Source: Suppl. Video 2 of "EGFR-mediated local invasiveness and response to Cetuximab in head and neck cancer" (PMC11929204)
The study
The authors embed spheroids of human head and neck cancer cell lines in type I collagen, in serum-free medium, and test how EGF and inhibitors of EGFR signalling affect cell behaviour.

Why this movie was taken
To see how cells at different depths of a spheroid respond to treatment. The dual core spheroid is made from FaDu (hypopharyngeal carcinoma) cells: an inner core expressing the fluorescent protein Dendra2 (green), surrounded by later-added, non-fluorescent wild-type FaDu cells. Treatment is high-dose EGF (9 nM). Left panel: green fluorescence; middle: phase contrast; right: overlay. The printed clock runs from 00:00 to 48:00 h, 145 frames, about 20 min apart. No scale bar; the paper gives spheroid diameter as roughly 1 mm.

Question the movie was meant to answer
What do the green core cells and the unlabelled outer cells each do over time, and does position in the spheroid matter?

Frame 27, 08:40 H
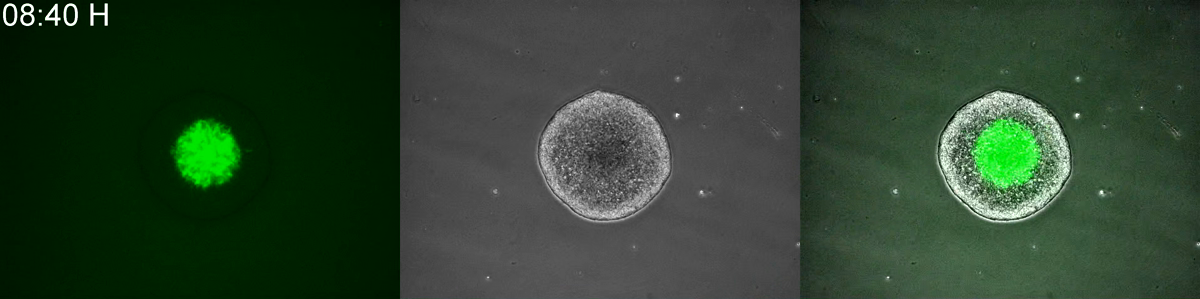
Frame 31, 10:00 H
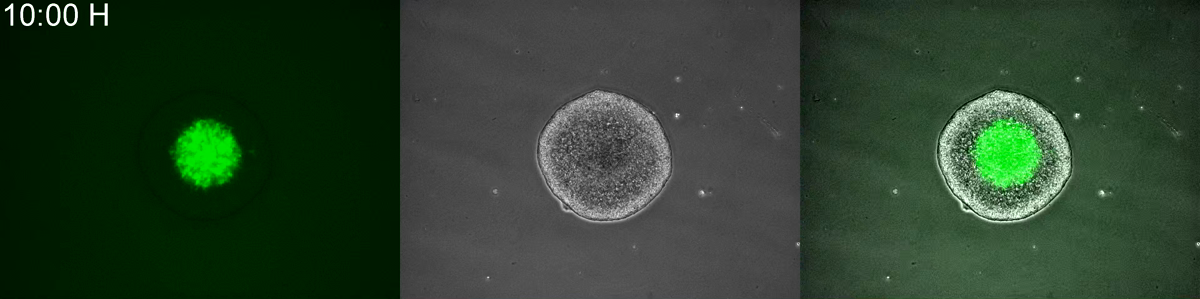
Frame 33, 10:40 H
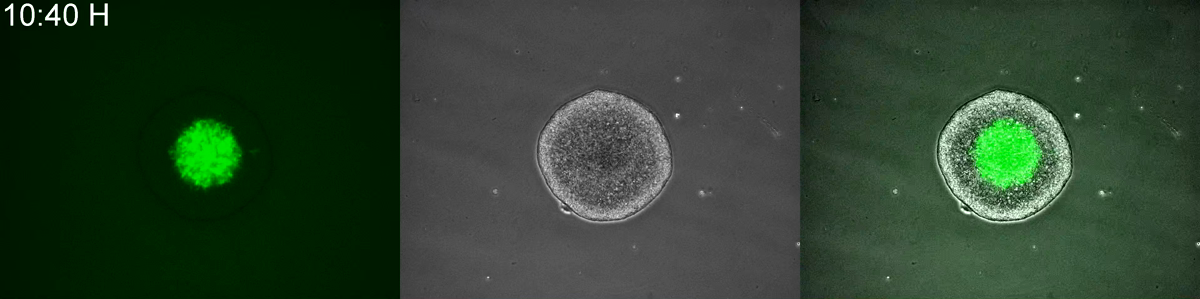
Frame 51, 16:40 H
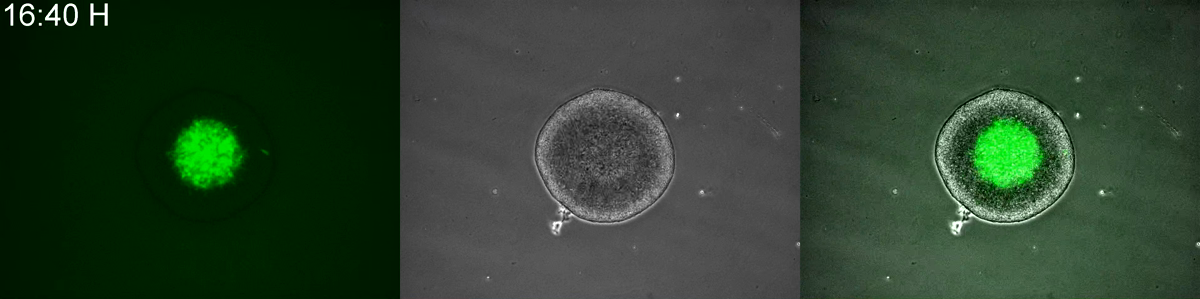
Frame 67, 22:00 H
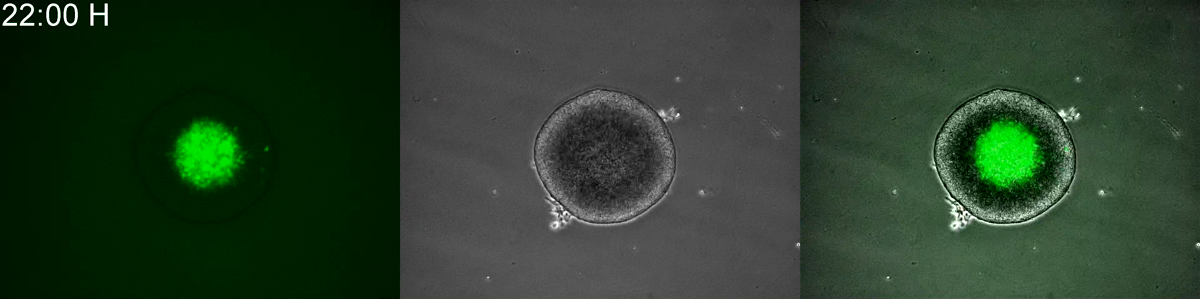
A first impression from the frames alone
Labelled core cells leave mainly on one side, away from the earliest and largest wild-type exit. Seen: the core stays nearly central, but the first cell to leave it, the two bright cells at the rim and all three clear escapees lie on one flank. This flank adjoins the second exit and is far from the first, broadest wild-type group. That group sits by the oldest opening yet shows no clear Dendra2 cell to the end; only faint labelled spots appear elsewhere in the outer shell. Inference: an open exit is not enough to let core cells out. This weakens the notes' idea that labelled cells simply use exits opened by shell cells. Possible causes are a sub-population mixed into one side at assembly, a thinner or looser shell there in z, a one-sided EGF or antibody gradient, or chance with few cells.

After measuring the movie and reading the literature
Core cells exit late, mostly on one side
In one antibody-treated tumour ball, labelled cells from the centre came out mainly on one side, and all six measured exits were at places where unlabelled cells were already out, but by then most of the edge was open, so this could be chance.

The movie is the antibody arm, not EGF alone: it matches the EGF plus Cetuximab column of Fig. 1C and the third panel of Video 1. In the EGF-only spheroid labelled cells leave on all sides.

The decisive test for any link between labelled and unlabelled exits did not exclude chance. In 6 of 6 persistent labelled crossings, unlabelled cells were already out at that angle, but 4.75 were expected because most of the rim was open by then (p=0.23). In the EGF-only spheroid it was 12 of 16 against 10.9 (p=0.38). So neither following nor independence is shown.

The one-sidedness is real in this spheroid but softer than claimed. The core stays central. The first labelled cell buds due east at frame 21, and 3 of 3 bright escapees leave on the east to south-east flank. Unlabelled cells first emerge at the south-west by frame 31-35. About 8 of 10 labelled spots outside lie on the eastern half, against 49% of the invasive area; p=0.046, post hoc and not independent. Lighting and registration do not explain it, though dim cells inside the shell can be missed. Two details change: the bright cells use a separate south-east exit, not the second one, and 1 labelled cell does cross at the edge of the first exit near frames 127-133.

The first reader's 'an open exit is not enough' holds: the south-west was open for about 98 frames before a labelled cell was out there, and north and north-west had labelled cells near the rim and unlabelled exits with none out. The step to 'core cells do not use shell-cell exits' does not: no crossing was at a closed angle. A simpler account fits: labelled cells were not detected near the south-west rim until frame 105, against 41 at the east. Labelled exit time follows arrival (rho 0.71) rather than unlabelled exit time (0.37); combining them gives 0.78, partly by construction. At the east and south-east, labelled cells emerged after unlabelled neighbours, which suggests following but is expected when unlabelled cells are far more numerous.

Why the first cells went east is untested. In-plane shell thickness does not predict it, as north is thinner; depth is unknown.

The paper says core and peripheral cells invade and both are inhibited by Cetuximab; it plots no angles or order. Uneven invasion and re-use of breaches are known (PMC13768457, PMC9498339). This is a modest case of a known kind, n=1. Many such spheroids with z-stacks and two labels, scored while few gaps are open, would decide it.

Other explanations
(a) Labelled cells need gaps made by unlabelled cells. For: 6/6 crossings at open angles, the E and SE sequences. Against: p=0.23, abundance bias, N and NW. About 0.15.

(b) Labelled sub-population or stray cells in the E shell at assembly. Against: no shell spots in frames 1-20 and visible budding from the core. Dim cells could be missed. About 0.08.

(c) Thinner or looser E shell. In-plane gap at t0: N 20.8, NE 21.2, S 22.8, SE 23.5, E 24.0, SW and NW 25.5, W 28.0 px. For: W is thickest and has fewest labelled cells. Against: N and NE are thinner than E but lag by 50-60 frames. z untested. About 0.1.

(d) One-sided EGF or antibody gradient. Against: unlabelled cells exit first at SW, roughly opposite. Not testable. About 0.03.

(e) Imaging artefact. Against: checks. Focus depth untested. About 0.03.

(f) The first reader's view, that core cells do not use shell-cell exits. 'An open exit is not enough' holds (SW open about 98 frames before labelled exit; also N, NW). 'Weakens the shared-exit idea' is not supported: 0 of 6 crossings were at a closed angle. About 0.01 as a positive cause.

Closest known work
Nearest: PMC9498339 (opened). Breast cancer spheroids in a basement-membrane shell in collagen: later cells trail leaders through existing holes without new holes. Same: invasion through shared exits. Differs: no core/shell label, no EGFR block. Left as new here: only the labelled-core record of exit side and timing in 1 FaDu spheroid under EGF+Cetuximab.

PMC9343607 (opened): 4T1 cells move core to edge and lead 67NR cells. Differs: two cell types, mixed at random.

PMC10468890 (opened): highly migratory cells lead weakly migratory ones. Differs: sorted phenotypes, not position.

PMC13768457 (opened): uneven timing and sides of invasion within one spheroid, and cited one-directional invasion; makes a one-sided exit ordinary. Differs: no label.

PMC12836854 (opened): layered FaDu spheroids, inner cells labelled; radiosensitivity, passages read not on invasion.

PMC10605924 (opened): long protrusions through basement membrane, then outward-moving cells.

PMC4542310 (not opened, abstract): cooperative invasion in melanoma.

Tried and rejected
Following of unlabelled exits as an established rule: withdrawn after the random-angle test (6/6 vs 4.75, p=0.23). Cetuximab-specific need for a gap: withdrawn as a finding (EGF alone 12/16 vs 10.9, p=0.38). SW exit free of Dendra2: rejected, 1 cell tracked. Uneven light or panel misregistration: rejected. In-plane shell thickness as sole cause: rejected. Labelled exit set by earliest unlabelled exit: not supported in either movie (rho 0.37, 0.26). Video 1 as replicate: rejected, same spheroids. Literature searches found no angular exit analysis in a layered spheroid; open-access titles and abstracts only.

